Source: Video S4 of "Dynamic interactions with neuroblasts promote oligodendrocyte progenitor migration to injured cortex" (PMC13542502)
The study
The authors use a neonatal mouse cortical injury model, live imaging and three-dimensional culture to ask how oligodendrocyte progenitor cells born in the ventricular-subventricular zone (V-SVZ) migrate, and what contacts they make with migrating young neurons (neuroblasts). Part of the work looks at adherens junctions between cells.

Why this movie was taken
It films the ventricular surface (ependymal cells) of a V-SVZ explant, for comparison with cells migrating out of explants, which are filmed in a separate movie. The explant is from neonatal R26R-PHA7-EGFP;Nestin-Cre mice and is embedded in Matrigel; no injury or drug treatment is mentioned. Green is PHA7-EGFP, a GFP-tagged Plekha7, a component of the adherens junction complex, expressed in Nestin-lineage cells. A single intracellular spot per cell can also be labelled, probably at the centriole. Single panel, confocal, one image every 30 min; elapsed time in minutes is printed at top left (0 to 510 min in the usable frames). The length of the scale bar is not stated for this movie.

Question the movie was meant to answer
How does the PHA7-EGFP signal at the ventricular surface behave over several hours?

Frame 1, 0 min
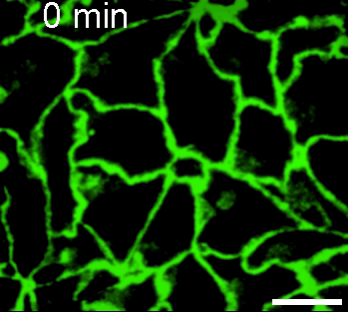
The apical faces of ependymal cells, or of radial glia still becoming ependymal cells at this neonatal age, tile the ventricular surface as a closed epithelial sheet. Each cell is ringed near its apex by an adherens junction belt, in which cadherins bind neighbouring cells and catenins link them to actin. In other epithelia, Plekha7 sits in this apical belt and binds p120-catenin (PMC2924883); whether it also tethers microtubule minus ends there is disputed (PMC10184829). PHA7-EGFP therefore reports where Nestin-lineage cells hold junctional complex, though not how much tension it carries.

The belts are assembled and almost everywhere continuous at the start: PHA7-EGFP outlines each polygonal cell, leaving most of its interior dark. It is strongest at vertices where several cells meet, either because junctional material concentrates there or because very small apical faces are packed together. Tiny closed outlines between broad cells, such as the one near the centre, could be apical endings of neural stem cells, as in the pinwheels known from this niche, or cells with shrinking apices. Many broad cells also hold one faint, speckled patch toward one side. Maturing ependymal cells gather their many basal bodies at one end (PMC5718522), so these patches could be centriole clusters, if the reporter labels centrioles, or a cytoplasmic pool.

The movie will test whether this network holds or remodels over hours, as a reference for junctional signal in migrating cells.

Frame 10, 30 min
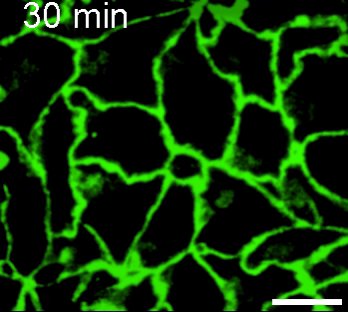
The ventricular epithelium keeps its junctional network over this first half hour. Nearly all neighbours stay the same, and the thick vertices and wavy borders persist with similar PHA7-EGFP signal. Stable belts need not be static: in other epithelia junction proteins exchange continually while the contact holds its shape.

Local adjustments are small. Toward the right, the narrow cell with diffuse cytoplasmic signal brings its far border inward, shortening its end contact with the elongated cell below. Part of this is shared tissue drift; the rest could be slight apical narrowing, by actomyosin or pull from neighbours. The tiny central cell looks slightly rounder and more open, so it shows no sign of apical closure yet.

A compact PHA7-EGFP spot in the broad cell left of centre now sits clearer of its border, and is the best centriole candidate so far, though a vesicle is possible.

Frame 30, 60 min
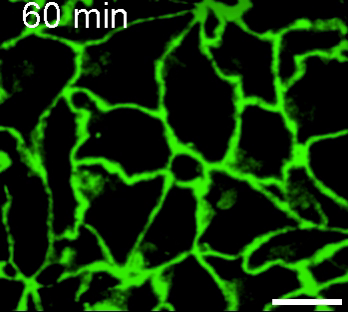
The ventricular epithelium still holds its junctions and neighbour arrangement at one hour. The sheet shifts slightly, more on the right than around the central cell, and the belts move with the cells without breaking, as expected when cadherin adhesions transmit small strains across a connected sheet.

The narrow cell at right moves its far border back out and regains some of its end contact with the elongated cell below. The slight narrowing I described at 30 min was therefore a reversible fluctuation or drift, not the start of apical constriction. The tiny central cell keeps an open, round apex.

Lower left, the border that seemed to end freely now meets the neighbouring belt. PHA7-EGFP may have filled a sparse stretch, though a small focus change would look the same.

The compact spot in the broad cell left of centre persists and travels with its cell, which favours a centriole over a fast-moving vesicle. The larger patch in the cell right of centre also persists, but is too broad for a single centriole.

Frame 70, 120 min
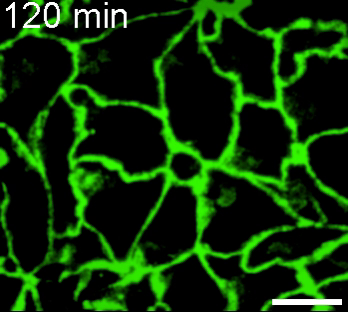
The ventricular epithelium keeps the same neighbours and nearly the same PHA7-EGFP outlines through two hours, and the tiny central apex stays open. Its belts therefore outlast small movements inside the cells, whatever molecular exchange may be occurring within them.

The compact spot in the broad cell left of centre moves independently of that belt: it lies clear of the left border at 60 min, cannot be separated from it at 90 min, and at 120 min stands out again on a short bridge of signal. My view that it simply travels with its cell was wrong. A centriole can wander beneath the apical membrane, probably under microtubule pulling, but a vesicle or junction fragment docking at the border fits as well.

At lower left, the faint link beside the star-shaped vertex thins and breaks up. PHA7-EGFP may have become sparse there, or the belt may have tilted out of focus; no cells visibly separate, so contact loss is not shown.

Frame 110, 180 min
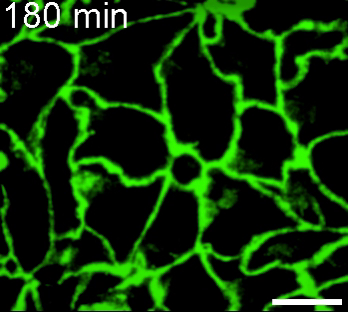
The ventricular epithelium keeps every neighbour relationship I can follow through three hours, while single cells adjust their outlines. The clearest case is the cell right of centre: its nearly flat, angular upper border bows into a smooth arch by 180 min, while both of its upper corners move down, partly with the tissue. Its contacts stay unbroken, so the cell probably rounds as tension along its borders rebalances, although slight tilting of the sheet could contribute.

PHA7-EGFP inside cells is more changeable than in the belts. The rounded patch in the cell below and right of the tiny central apex loses its compact outline and becomes irregular, as a vesicle cluster, a loose group of basal bodies or a cytoplasmic pool might; a focus shift remains possible.

The compact spot left of centre is back against its border at 150 min and sits at the tip of a short spur at 180 min, much as it did at 120. Repeated attachment to the same stretch favours a junction-linked fragment or membrane fold and weakens the centriole reading. A similar spur shows more clearly above the central apex, which stays open and widens slightly.

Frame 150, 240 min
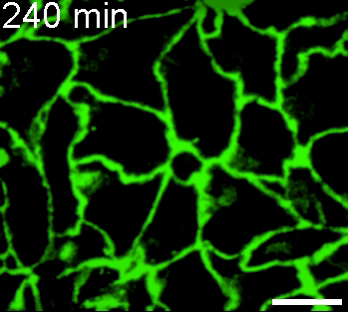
The ventricular epithelium keeps its neighbours through four hours, while individual belts tighten, bend and shed or gather small pieces of PHA7-EGFP. The upper border of the broad cell left of centre straightens from an arch, probably because its line tension rises or the pressure difference across it falls. The cell right of centre does the reverse: its smooth upper arch becomes kinked again by 210 min and stays so, making the rounding I described at 180 min a reversible fluctuation.

The tiny central apex is widest so far at 210 min, then its open area falls by about a sixth by 240, so its widening has turned into narrowing.

The compact spot left of centre is still joined to its border at 210 min and separates by 240. A vesicle leaving the junction fits well, and a wandering centriole is possible; a permanently attached membrane fold is less likely. Below the central apex, a short spur on another border is replaced by a rounded bud. In a dark cell at lower left, two compact spots appear at 240 min where one was usually visible before; a centriole pair or two vesicles would both fit. Whether any of these pieces are endocytosed cannot be told from this marker alone.

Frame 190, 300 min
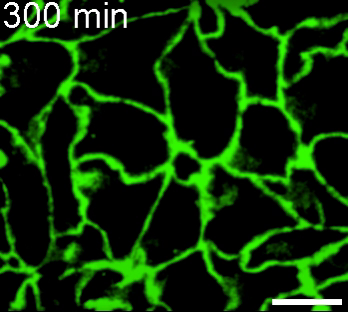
The ventricular epithelium keeps its neighbours through five hours, but one belt loses PHA7-EGFP further at a single weak point. On the border between the tall cell above the central apex and its right-hand neighbour, a narrow neck that was also sparse at 60–90 and 210–240 min is almost a gap at 300 min. Junctional material may be thinning there faster than it is replaced, or the belt may be dipping out of focus; the two cells do not visibly part.

The cell right of centre flattens its kinked upper border by 300 min without spreading: its two upper corners shift together with the tissue. With the earlier arch and kink, this suggests borders whose tension fluctuates rather than steady remodelling.

The tiny central apex keeps narrowing and becomes more angular; its open area is now about 30% below its 210 min peak, though still not smaller than at the start. The compact spot left of centre touches its belt again at 270 min, then stands clear and dimmer at 300, shifted down beside its border. That fits a mobile vesicle or a wandering centriole equally well.

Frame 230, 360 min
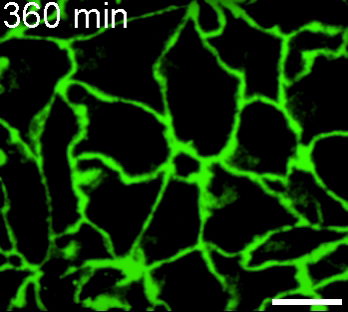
The ventricular epithelium holds its neighbours through six hours, but its belts now behave differently from place to place. On the right border of the tall cell above the central apex, PHA7-EGFP spans the near-gap by 330 min, and by 360 that stretch runs as a smoother diagonal. The contact probably persisted while junctional material was replenished, or the belt tilted back into focus. By contrast, the long belt on the left side of the dark, elongated cell at left loses about a quarter of its signal and turns beaded, while nearby belts hold theirs. That argues against bleaching of the whole sheet; local junction loss or tilt could explain it.

The narrow cell at upper right begins to lose visible apical area as its two long borders draw closer. Apical constriction is possible, tilt too.

The cell right of centre arches its flattened upper border again. The tiny central apex narrows a little more, back near its starting size by 330 min, and stays open.

The dot left of centre, dimming since 240 min, is faint at 330 and gone at 360, with only a small bump on the nearby border. It may have rejoined the junction or left the focal plane.

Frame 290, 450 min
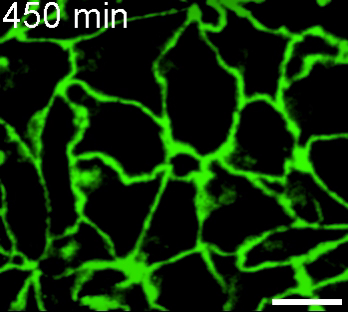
The ventricular epithelium keeps its neighbours through 450 min, but the narrow cell at upper right loses about a fifth to a quarter of its visible apical area. Its upper belt descends toward its lower one, and the upper vertex of its left border moves outward, mostly after 420 min, so that border tilts without breaking. The neighbour on the far side enlarges, and also extends upward along the tall cell as a tiny apex above it withdraws. Apical constriction or exit of the narrow cell would fit, as would tension from its expanding neighbour; tissue tilt could add to it. The large cell at the right edge flattens its rounded upper border.

The tiny central apex widens slightly again, so its narrowing was a fluctuation rather than progressive constriction.

The beaded belt left of the dark, elongated cell shows a small gap from 390 min onward, without visible separation.

In the cell right of centre, a faint bud on the bright vertex at 360 min becomes a separate dot by 390 and remains beside it, as a vesicle shed from the junction would. The patch below and right of the central apex regains a rounded lobe. The dot left of centre does not reappear.

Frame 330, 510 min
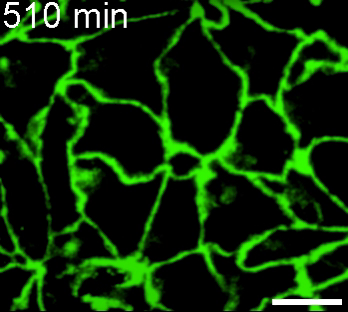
The ventricular epithelium ends 8.5 hours with the neighbour relationships I could follow still intact, while border shapes keep fluctuating and a few places change steadily. At upper right, the top vertex of the narrow cell's left border moves outward by about a fifth of the scale bar and the border bows, as the cell's visible apex shrinks a little more. Sustained pull from neighbours or constriction of this cell is likely, with tissue tilt possible. By contrast, the large cell at the right edge rounds its upper border again, so the flattening I noted at 450 min was reversible. The cell right of centre turns its smooth arch into an angular one. Its belt thins again just below the upper left vertex at 480 min, a spot that has been weak throughout, and stays joined. The gap in the belt left of the dark, elongated cell persists.

Junctional material also buds: a lobe on that dark cell's right border, first visible at 450 min, pushes into the cell and is nearly detached by 510. Two bright spots return in the dark cell at lower left.

The tiny central apex stays open. The lobe below and right of it stands further from its border, too large for a single centriole; a vesicle cluster, a basal-body cluster or another cytoplasmic pool remains possible.

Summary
Ependymal cells, or radial glia still maturing into them, cover the ventricle as one sheet, joined near their apices by adherens junction belts. PHA7-EGFP shows where Nestin-lineage cells hold junctional complex. In other epithelia, Plekha7 joins the apical cadherin belt and binds p120-catenin (PMC2924883); its role in anchoring microtubules is disputed (PMC10184829).

From 0 to 510 min the cells keep the neighbours I could follow, and I saw no clear division, cell loss or new contact. Within this stable network, borders bend and recover: the cell right of centre arches its upper border at 180 min, kinks it by 210, flattens it by 300, arches it again by 360 and ends angular. The tiny central apex widens until 210 min, returns near its starting size by 330 and reopens slightly. Fluctuating actomyosin tension is probable, with some tilt or drift possible. Other changes run one way: the narrow cell at upper right shrinks after 330 min while its left-hand neighbour grows, and the belt left of the dark, elongated cell loses almost half its signal. Small spots and buds attach to belts and leave them. Many broad cells keep one speckled, off-centre patch, which could be a cluster of basal bodies or a cytoplasmic pool.

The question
At the ventricular surface, PHA7-EGFP stays in linear belts around most cells, strongest at many vertices, for 8.5 hours. The frames at 0, 60, 240, 360 and 510 min show the same network with modest changes of shape. Exceptions are local: a recurrent neck above the central apex that nearly gaps at 300 min and refills by 330, a faint link at lower left that is gone by 240, and the fading left belt, gapped from 390. No cells visibly separate at any of them. The intracellular signal is more changeable.

The movie answers clearly for the belts' position and persistence, but only partly for their dynamics: frames every 30 min cannot show protein exchange. It does not establish centriole behaviour, because no spot could be identified securely. In the separate movie of migrating cells the reporter appears mainly as compact, moving spots rather than belts.

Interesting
1. The narrow cell at upper right loses about a quarter to a third of its visible apical area between 360 and 510 min, as its upper and lower borders approach and its left-hand neighbour expands. It may be constricting its apex or leaving the surface. Confidence is moderate for the area loss, low for the cause, because tilt could contribute. Z-stacks with a membrane marker and myosin inhibition would test this.

2. One belt fades by almost half, mostly after 300 min, while nearby belts keep most or all of their signal; another thins at one point and recovers. Plekha7 may be locally lost or replaced while contacts persist. Confidence is moderate for the signal changes, low for the mechanism. Faster z-stacks with labelled cadherin, plus FRAP, would separate turnover from focus change.

3. The dot left of centre repeatedly joins its belt and leaves it, is free at 240 min, and is lost by 360; another dot leaves a bright vertex between 360 and 390, and a bud grows from a third belt after 450. Junction-derived vesicles fit all three, but a wandering centriole remains possible for the first. Confidence in the movements is moderate, in identity low. Centrin and endosome markers would distinguish these and test the speckled patches, and blocking dynamin would test endocytosis.

